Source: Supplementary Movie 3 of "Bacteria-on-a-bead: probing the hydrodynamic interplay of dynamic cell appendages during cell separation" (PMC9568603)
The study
The authors let Caulobacter crescentus attach to polystyrene beads by the stalk and holdfast pole, so that the pole carrying the flagellum and pili points outward, and study what these appendages do around the time a predivisional cell (stalked mother side plus future swarmer daughter side) divides.

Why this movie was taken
It is part of the set on trapped beads late in the division cycle. A 3 µm bead carrying cells is held by optical tweezers in PYE medium in a microfluidic chamber without flow. The supplement gives the strain as NA1000 ΔcheYII hsfA+ (deletion of CC0437), whose flagellum does not switch rotation direction; the main text figure citing this movie speaks of wild type, so the genotype is not fully certain. Bright field, single panel, no fluorescent marker; the round object is the bead. Scale bar 2 µm. The printed clock runs from 00:00 to 06:00 over 301 frames, read as seconds and hundredths (about 50 frames per second, which fits the methods).

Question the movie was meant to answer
How do the bead and the attached cells, including the two sides of a predivisional cell, move over these seconds?

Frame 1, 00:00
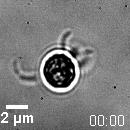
Several Caulobacter crescentus cells are anchored to one bead by holdfast, the adhesive at the stalked pole, so their opposite poles face the medium. In a late predivisional cell, that free pole belongs to the future swarmer and carries a newly built flagellum and pili. Because the mother side is fixed, thrust and torque from the flagellar motor must pass through the cell body, and through the narrowing division site, to the bead. The optical trap resists displacement of the bead but probably leaves it fairly free to turn, so the movie can test whether bead and cells move as one body or the daughter side moves relative to its mother. Known from other work, the motor runs clockwise by default and pushes the cell, and CheYII reverses it (PMC7534056); a ΔcheYII cell should therefore push without switching, giving a steadier drive.

The longest cell, on its own flank of the bead, shows roughly 3.3 µm of its length beyond the bead's edge, measured along its curve, and bends sharply near its middle, which makes it the best predivisional candidate. Its outer half is fainter, probably because it tilts out of focus. The bend may mark a flexible division site, but crescent curvature contributes and no constriction is resolved. A shorter cell and a crowded group, probably two or three cells, occupy the other side, so drag and any thrust are unevenly distributed. Flagella and pili are too thin to see here, and one frame cannot show whether any motor is turning.

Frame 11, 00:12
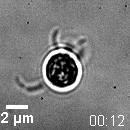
The cells and bead are turning together as one body, probably driven by flagellar thrust. All the cells swing roughly 20° counterclockwise around the bead in 0.2 s, without reversal, and the marks inside the bead turn with them. That is about a quarter turn per second (the clock's last digits are sixtieths of a second). It is more than twice the roughly 8° that Brownian rotation would give a bare 3 µm bead in this time, and the holdfasts show no visible slip. The bead centre moves only about 0.2 µm, so the trap restrains translation while allowing this turn.

The long cell moves away from the direction its free pole points. A flagellum pushing from that pole would produce this, because the bend directs thrust along the bead's edge, giving it leverage. The other cells may contribute. Its outer half turns nearly as much as its inner half and looks sharper, perhaps from a change in tilt; independent daughter motion is not clear yet.

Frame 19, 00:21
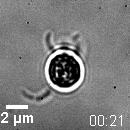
The cells keep driving the bead round at an unchanged pace, which points to a motor working continuously without a pause or reversal. Every attached cell swings about 15° further counterclockwise in 0.16 s, still about a quarter turn per second, and the marks inside the bead follow. The holdfasts therefore still transmit the torque without visible slip.

The bead centre also shifts about 0.2 µm, roughly opposite to where the long cell's free pole points. A flagellum pushing there would produce both effects: off-centre thrust turns the bead while the net force displaces it in the trap. If so, the displacement should swing round as the cell does; trap drift remains possible.

A paler break now separates two similar-length halves of the long cell at its bend, probably the division constriction that was unresolved earlier. The bend angle changes little, so the daughter side is carried with its mother, without clear independent swivelling.

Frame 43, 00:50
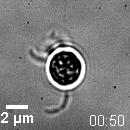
The attached cells keep turning the bead counterclockwise as one rigid assembly. In 0.48 s all the cells and the marks inside the bead swing about 37°, roughly 0.2 turn per second. That is a little slower than before, mainly because they slow briefly near 00:35, but they advance without reversing. The turn has now passed 70° in about 0.85 s, which fits a motor holding one direction; the window is too short to tell a non-switching mutant from a wild-type cell between switches.

The bead centre moves about 0.25 µm away from the long cell's side, at a large angle to its previous step. As that cell's free pole swings round, the reaction to its flagellum should swing too and shift the bead roughly this way, so the prediction holds so far, though trap drift is still possible.

The long cell keeps its bend near 60°, so the daughter side shows no independent swivelling. Its pale midcell break has faded into a continuous curve, so my earlier reading of it as a constriction is less secure; tilt or focus could explain it.

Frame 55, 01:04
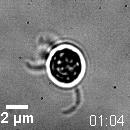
The cells still drive the bead counterclockwise as one body, with no pause or reversal, which fits a flagellar motor held in one direction. Every cell, the crowded group included, and the marks inside the bead swing about 21° together in 0.24 s, a quarter turn per second, so the holdfasts show no slip. The total turn is now about a quarter revolution, far beyond what diffusion should give in this time.

The bead shifts another 0.2 µm, mainly away from the long cell, and its path so far curves counterclockwise as the cells turn. A thrust reaction that rotates with the long cell would do this; simple drift in the trap would not be expected to follow the cell round. The long cell keeps its bend and its outer half follows the inner, so the putative daughter side still transmits torque without visible swivelling.

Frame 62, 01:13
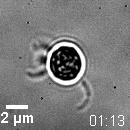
The cells continue to turn the bead counterclockwise as one body, so the propulsive torque has not paused or reversed. The long cell, the shorter cell and the marks inside the bead all advance about 17° in 0.14 s, about a third of a turn per second. This is faster than before, a fluctuation around a continuous drive. The matching turns again show no holdfast slip.

The bead moves about 0.2 µm, and its successive steps now trace an arc: their direction has swung about 80° counterclockwise since the start, following the cells' turn of 110°. The bead is therefore gyrating as well as spinning. A bead pushed off the trap's centre by thrust that rotates with the long cell should move this way, stepping sideways to the force instead of directly opposite the free pole. The curve so far fits a radius near 0.4 µm.

A pale break reappears at the long cell's bend, where it was seen earlier. This strengthens the case for a division constriction whose visibility varies with tilt or focus. The bend stays near 60-70°, so the putative daughter still follows its mother without visible swivelling.

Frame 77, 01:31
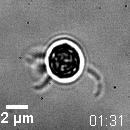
The cells keep turning the bead counterclockwise as one body, so the motor drive continues without a stop or reversal. Over 0.30 s the long cell, the shorter cell, the crowded group and the marks inside the bead all advance about 26°, so no holdfast slips. This pace, about a quarter turn per second, matches the average since the start and makes the preceding faster stretch look like a fluctuation.

The bead shifts about 0.2 µm, in a direction turned about 30° further counterclockwise, so it keeps circling in the trap in step with the cells. A thrust that rotates with the long cell and is balanced by the trap explains both the circling and why each step runs across the free pole's direction, although other flagella could add to it.

The pale break at the long cell's bend is now distinct and persists as the cell turns, strengthening the case for a division constriction. The bend still holds near 60-65°, so the putative daughter and mother remain mechanically coupled, with no resolved swivelling between them.

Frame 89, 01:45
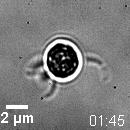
The cells keep turning the bead counterclockwise as one body. In about 0.24 s the long cell, the shorter cell and the marks inside the bead advance together by about 21°, a quarter turn per second, with no pause or holdfast slip. They have now covered nearly half a revolution, which fits a motor that has not switched.

The new feature is in the long cell: its outer half, the putative daughter, fades steadily to a pale outline while its inner half stays sharp. The daughter side probably tips out of the focal plane. It might hinge at the constriction, but the marks inside the bead and the crowded cells also change contrast, so tilting of the whole assembly is at least as likely. In the plane, the bend stays near 60°, so no independent swivelling is resolved.

The bead shifts under 0.2 µm, again turned further counterclockwise than its last step, so it stays on the same circling path. Its displacement keeps pace with the long cell's turn, as expected if thrust at the free pole holds the bead off the trap's centre.

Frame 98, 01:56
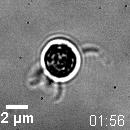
The cells keep driving the bead counterclockwise as one body and have now turned it about half a revolution from the start. Over 0.18 s the long cell's inner half, the shorter cell, the crowded group and the marks inside the bead all advance about 17°, still just over a quarter turn per second. Propulsive torque therefore continues without a reversal, and the holdfasts hold.

The outer half of the long cell, the putative daughter, has almost vanished into a faint outline while the inner half stays dark and sharp. It is too faint for its bend to be measured, so in-plane coupling can no longer be judged well. The shorter cell looks foreshortened and the bead's marks rearrange somewhat as well as rotate, so the whole assembly probably tilts. Some hinging at the constriction remains possible.

The bead moves about 0.2 µm away from the long cell, continuing its curve. Its path has now bent through roughly 160° at a radius near 0.5 µm while the cells turned about 175°. This close match makes a thrust rotating with the cells, pushing against the trap, a better explanation than trap drift.

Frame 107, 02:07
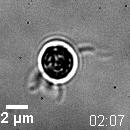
The putative daughter half of the long cell now appears to move relative to its mother, the first good sign of independent motion across the division site. Its faint outer half swings outward progressively, turning about 30° and bringing the two halves closer to a straight line. Meanwhile, the mother side, the shorter cell, the crowded group and the bead's marks turn only about 5-8° counterclockwise. Because those marks keep nearly the same pattern, tilt of the whole assembly is now a weaker explanation than I favoured before. Hinging or twisting at the constriction, probably driven by the daughter's flagellum, fits better, though out-of-plane motion makes the angle approximate.

The assembly's rotation drops to roughly 0.1 turn per second, while the bead shifts about 0.3 µm away from the long cell. If the flagellum now pushes more directly along the line to the bead, it loses leverage but keeps its thrust. That could explain the slowing without any motor pause, although trap drift could still contribute to the shift.

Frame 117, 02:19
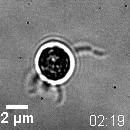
The whole assembly is now rolling out of the focal plane while its in-plane turn has slowed to a crawl, so drive probably continues but about a different axis. The attached cells advance only about 2-5° counterclockwise in 0.2 s, mostly late, yet the marks inside the bead rearrange, the putative daughter sharpens steadily and the crowded group opposite blurs. My previous note discounted tilt too strongly: part of the daughter's apparent swing may be projection.

With both halves of the long cell in focus, a distinct pale gap separates them, the clearest sign yet of a deep division constriction. They meet at only about 25-30°, against 60-65° earlier. Hinging there remains plausible, because sharp focus along both halves argues against a strongly bent cell seen edge-on.

The bead moves another 0.3 µm, mainly away from the long cell and also late. Flagellar thrust pointing more nearly at the bead would push it this way with little in-plane leverage, though trap drift remains possible.

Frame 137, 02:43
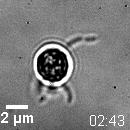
The putative daughter now clearly moves relative to its mother across the division site, as expected if its flagellum drives a flexible or twisting junction. The bend first sharpens to nearly 60°, then the daughter sweeps outward by about 50° in 0.2 s, while the mother, shorter cell and bead marks turn only about 10°. Both halves stay sharp, so tilt alone cannot explain this. The daughter's curve also flips from facing the bead to facing away while the mother's curve holds. This suggests that the daughter rolls about its long axis, as motor torque would counter-rotate it.

The assembly turns about 12° counterclockwise in the first 0.14 s, while strongly bent, but only about 6° in the next 0.26 s after straightening. The bead's drift also reverses by roughly 0.2-0.3 µm as the daughter swings. A steady motor whose thrust changes direction with the daughter fits both, better than trap drift or a pause.

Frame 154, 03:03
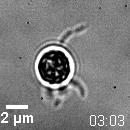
The putative daughter repeats its swing across the division site, so this looks like a cyclic motion driven by a running flagellar motor rather than a single slip. Its bend with the mother snaps from about 20° to 50-60° in 0.05-0.1 s, holds briefly, then opens to roughly 15° over the next 0.17 s. Its curve again flips from facing the bead to facing away. The bend peaks about 0.4 s after the last one. That favours the daughter rolling about its long axis under motor counter-torque, but full turns cannot be told from twisting back and forth.

The assembly again turns mostly while the daughter is bent: about 15° of its 20° counterclockwise advance comes in the first 0.15 s. Once the cell straightens, rotation nearly stalls and the bead moves about 0.3 µm, partly away from the long cell and partly sideways, onward along its counterclockwise path. This repeated pairing strengthens the idea that the daughter's angle switches its thrust between turning and pushing the bead.

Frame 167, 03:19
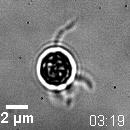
The putative daughter goes through a third bend-and-open cycle, so the motion at the division site now looks repetitive, at about 2.5-3 cycles per second judging by successive bend peaks. The bend rises from roughly 20° to 45-50° in 0.08 s as the daughter folds clockwise while the mother turns counterclockwise, then opens to about 20° or less over 0.18 s. The daughter's curve again flips from facing the bead to facing away. Repeating in the same order, this is most simply explained by the crescent-shaped daughter rolling under motor counter-torque across a pliable junction, though back-and-forth twisting is not excluded.

The cells and bead marks advance about 15-16° counterclockwise together, almost all in the first 0.15 s around peak bend, then stop. The bead then shifts about 0.2 µm, late and mainly sideways to the long cell, in the direction of its counterclockwise circling. That supports a steady motor whose leverage changes with daughter angle: as the daughter swings open counterclockwise, its thrust swings too and carries the bead on round the trap.

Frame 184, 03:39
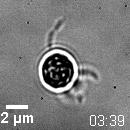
The putative daughter completes a fourth bend-and-open cycle, about 0.25 s after the last bend peak, so the rate is nearer 3-4 per second than a fixed 3. The bend rises from about 20° to 40-50° in about 0.06 s, holds briefly, then opens to about 20° by mid-interval, with perhaps slight rebending. The daughter's curve flips outward again. Its outer half is dark and sharp while bent, fades after opening, then sharpens with a pale gap at the constriction. That excursion in depth fits a conical rolling motion under flagellar counter-torque better than flapping in one plane, though partial back-and-forth twisting remains possible.

The cells and bead marks turn about 18° counterclockwise together, mostly in the first half while the daughter is bent, so holdfasts still grip. The bead shifts about 0.3 µm, mainly late and across the long cell's axis. Taken with the earlier steps, this carries it further round the same loop, of radius about 0.5-0.6 µm, and keeps it on the side of the trap opposite the daughter's free pole. Thrust that swings with the daughter and is balanced by the trap thus explains the displacement as well as the turning.

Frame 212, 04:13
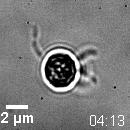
The putative daughter completes two more bend-and-open cycles, so its motion at the division site remains rhythmic, probably driven by a motor that keeps running. The bend with the mother reaches about 50° twice, roughly 0.3 s apart (about 3.3 cycles per second), and opens to about 20-30° after each peak. The daughter pales strongly after the first opening, then sharpens as it folds again. That again fits a conical roll under motor counter-torque, though back-and-forth twisting is not excluded.

All the cells turn about 32° counterclockwise together in 0.56 s, mostly in two steps leading into and around the bends, with near-stalls while the daughter is open. The holdfasts still grip.

The bead wobbles with this cycle: it shifts about 0.1 µm backward along its circular path at each bend, roughly opposite the daughter's folded free pole, then about 0.2 µm forward along that path, sideways to the long cell, as the daughter opens. Thrust that swings with the daughter explains both phases: folding clockwise turns the push one way while opening turns it back. This rhythm makes trap drift alone unlikely, and the larger forward phase carries the bead on round its loop.

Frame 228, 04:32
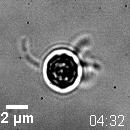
The putative daughter keeps cycling on its mother across the division site, as expected if its flagellar motor runs on through a still pliable junction. The bend grows from about 30° to about 50° in 0.1 s, opens to about 20° over the next 0.1 s, then returns to nearly 50° by the end. The peaks are therefore about 0.24 s apart, or roughly 4 cycles per second. The daughter's curve flips outward as it opens, its far end pales, and it curves back toward the bead on rebending. This sequence still favours a conical roll over flapping in one plane, without excluding back-and-forth twisting.

All the cells and bead marks turn about 21° counterclockwise, mostly in the first 0.15 s around peak bend; they nearly stall while the daughter is open and resume as it refolds. The holdfasts still grip.

The bead shifts 0.1-0.2 µm: slightly opposite the daughter's free pole at the bend, then sideways and away from the long cell, with much of the latter during rebending. It remains about half a micrometre from the centre of its loop, on the side roughly opposite the daughter, so the push persists up to this point.

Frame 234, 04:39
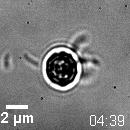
The predivisional cell divides: its last connection parts and the daughter swims free as a swarmer, confirming the putative daughter and division site. The gap widens at about 04:33, the daughter foreshortens to a nearly end-on spot by 04:34, then comes back into plane and leaves. Its centre travels about 2.2 µm in 0.12 s, and its in-plane speed rises from roughly 10-18 to about 27 µm/s, partly because it levels out. This is active swimming, so the flagellar motor must already have been running. The daughter departs broadly away from where its free pole pointed, as a pushing flagellum would drive it, although the end-on turn hides which pole leads. Repeated twisting probably helped break the last link, but this movie cannot separate that from envelope cleavage.

The mother stays attached. The assembly turns only about 3° counterclockwise, and the bead shifts about 0.2 µm toward where the daughter's free pole had pointed, mostly around separation. Trap recoil after losing the daughter's thrust explains this well, supporting that thrust as the main source of earlier motion.

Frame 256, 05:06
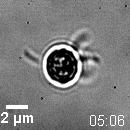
With the swarmer gone, the cells left on the bead nearly stop turning it, so the daughter's flagellum was the main engine all along. In 0.45 s the mother, the crowded cells opposite and the marks inside the bead change angle by no more than about 5°, with no consistent direction, whereas the assembly turned about 32° in 0.56 s shortly before division. A stalked mother's newly formed pole is known to lack a flagellum, and here the mother no longer shows the rhythmic bending. Any flagella on the other cells add little. The bead's marks still rearrange slightly, probably from thermal tilting.

The swarmer swims out of view within about 0.1 s, veering along its own long axis.

The bead moves about 0.25 µm more in the direction in which it began to recoil, toward where the daughter's free pole had pointed. It has now come back about 0.45 µm since separation. The trap therefore probably goes on pulling it back from the offset that thrust had held, though the later part is slower than simple recoil and its cause is not resolved.

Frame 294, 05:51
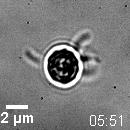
The assembly stays almost still in the plane, so losing the swarmer has removed the sustained drive rather than briefly interrupting it. In 0.75 s the mother, the cells opposite and the bead's marks change angle by less than about 5°, whereas the pace just before division would have carried them about 45°. The mother still shows no rhythmic bending, as expected once the flagellated daughter and the pliable junction are gone.

The cells do tilt slightly: one of the crowded cells sharpens into a clear rod while its neighbour's outer end and the mother become less distinct. The bead's marks rearrange mainly in the first half, then hold. A tilt this small fits Brownian rotation of a 3 µm bead, though weak thrust from another cell is not excluded.

The bead wanders only about 0.1-0.15 µm and partly returns, as expected in a soft trap. All the cells keep their places on it, so their holdfasts still grip.

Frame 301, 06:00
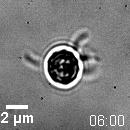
The cells left on the bead show only a small residual turn, probably thermal. Over 0.15 s the mother, the cells opposite and the marks inside the bead shift together by about 3-5° counterclockwise, with more of it late. That is the direction of the earlier drive and about half its pace, so weak thrust from another cell cannot be ruled out. However, a free 3 µm bead would turn by roughly this much through Brownian motion alone, and the preceding 0.75 s showed no net trend. The matching shifts again show the holdfasts gripping, and the bead centre wanders by less than 0.1 µm.

In the 1.4 s since division, the assembly has neither resumed sustained rotation nor shown rhythmic bending. The movie therefore supports the daughter's flagellum as the main engine: first it turned bead and cells as one body, then it also swung the daughter across a loosening division site until separation. The flagellum itself was never seen, so motor direction and switching remain inferred.

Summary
Several Caulobacter cells grip one trapped bead by their holdfasts. In the predivisional cell, flagellar torque generated on the daughter side must pass through the division site and the mother to the bead. From 00:00 to about 02:00, the cells and bead turned counterclockwise as one body, through about half a revolution, without reversal and at about a quarter turn per second (the clock's last digits are sixtieths). The bead centre circled counterclockwise in step, at a radius of about 0.5 µm, as expected if thrust rotating with the cell pushes against the trap.

From about 02:07 the daughter began moving relative to its mother, unmistakably by 02:43. It bent and opened repeatedly, at about 2.5 cycles per second at first and about 4 by the end, while the bead advanced in steps. This probably reflects a running motor acting across a loosening junction.

At about 04:33 the connection parted and the daughter swam away as a swarmer. By then the assembly had turned about 310°. The bead came back about 0.45 µm over the next half second, and until 06:00 only small, probably thermal, movements remained. No holdfast slipped visibly.

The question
The movie answers the question clearly for motion in the focal plane, and partly for its cause. Mother, daughter, other cells and bead first rotate together (00:00 to 01:56) while the bead gyrates in the trap. The daughter then swings on its mother as a gap appears between them (02:19, 02:43 to 04:32), while the rest still turn as one body. The daughter leaves at 04:33-04:39, and sustained rotation stops (05:06 to 06:00), identifying its flagellum as the main engine. The bead's offset, roughly opposite the daughter's free pole, is about ten times its scatter after release (0.05 µm), so thrust explains it better than Brownian motion or drift. Tilt makes angles approximate. The unseen flagellum and uncertain genotype leave motor direction and switching inferred.

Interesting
1. The daughter's angle appears to gate bead rotation: the bead turned at about 105-135° per second near peak bend and at 20° per second or less when the daughter opened (02:43 to 04:26). Meanwhile the bead stepped backward along its circle at each bend and forward at each opening. Changing direction and leverage of a steady thrust could explain both. Confidence is high for the pairing, moderate for the cause. Tracking both angles at high speed with a labelled flagellum, plus a paralysed-motor mutant, would test it.

2. The daughter's cycle is slow but quickens: the intervals between bursts of rotation shortened from about 0.38 to 0.24-0.3 s before separation. A free-swimming cell's motor runs at up to about 300 turns per second (PMC4302598), and its body should counter-rotate far faster than this daughter. The junction may resist rolling and loosen as division proceeds. Confidence is fairly high for the rate and low for loosening, from one cell. Aliasing at 50 frames per second is unlikely, because the bead's matching steps share the rhythm. Filming at several hundred frames per second, with a marker on one side of the daughter, would separate full rolling from twisting.

3. The daughter turned nearly end-on as it separated, then sped up to about 27 µm/s in the plane. Motor torque may help break the last link. Confidence is low from one event; compare separation times in motile and paralysed cells.

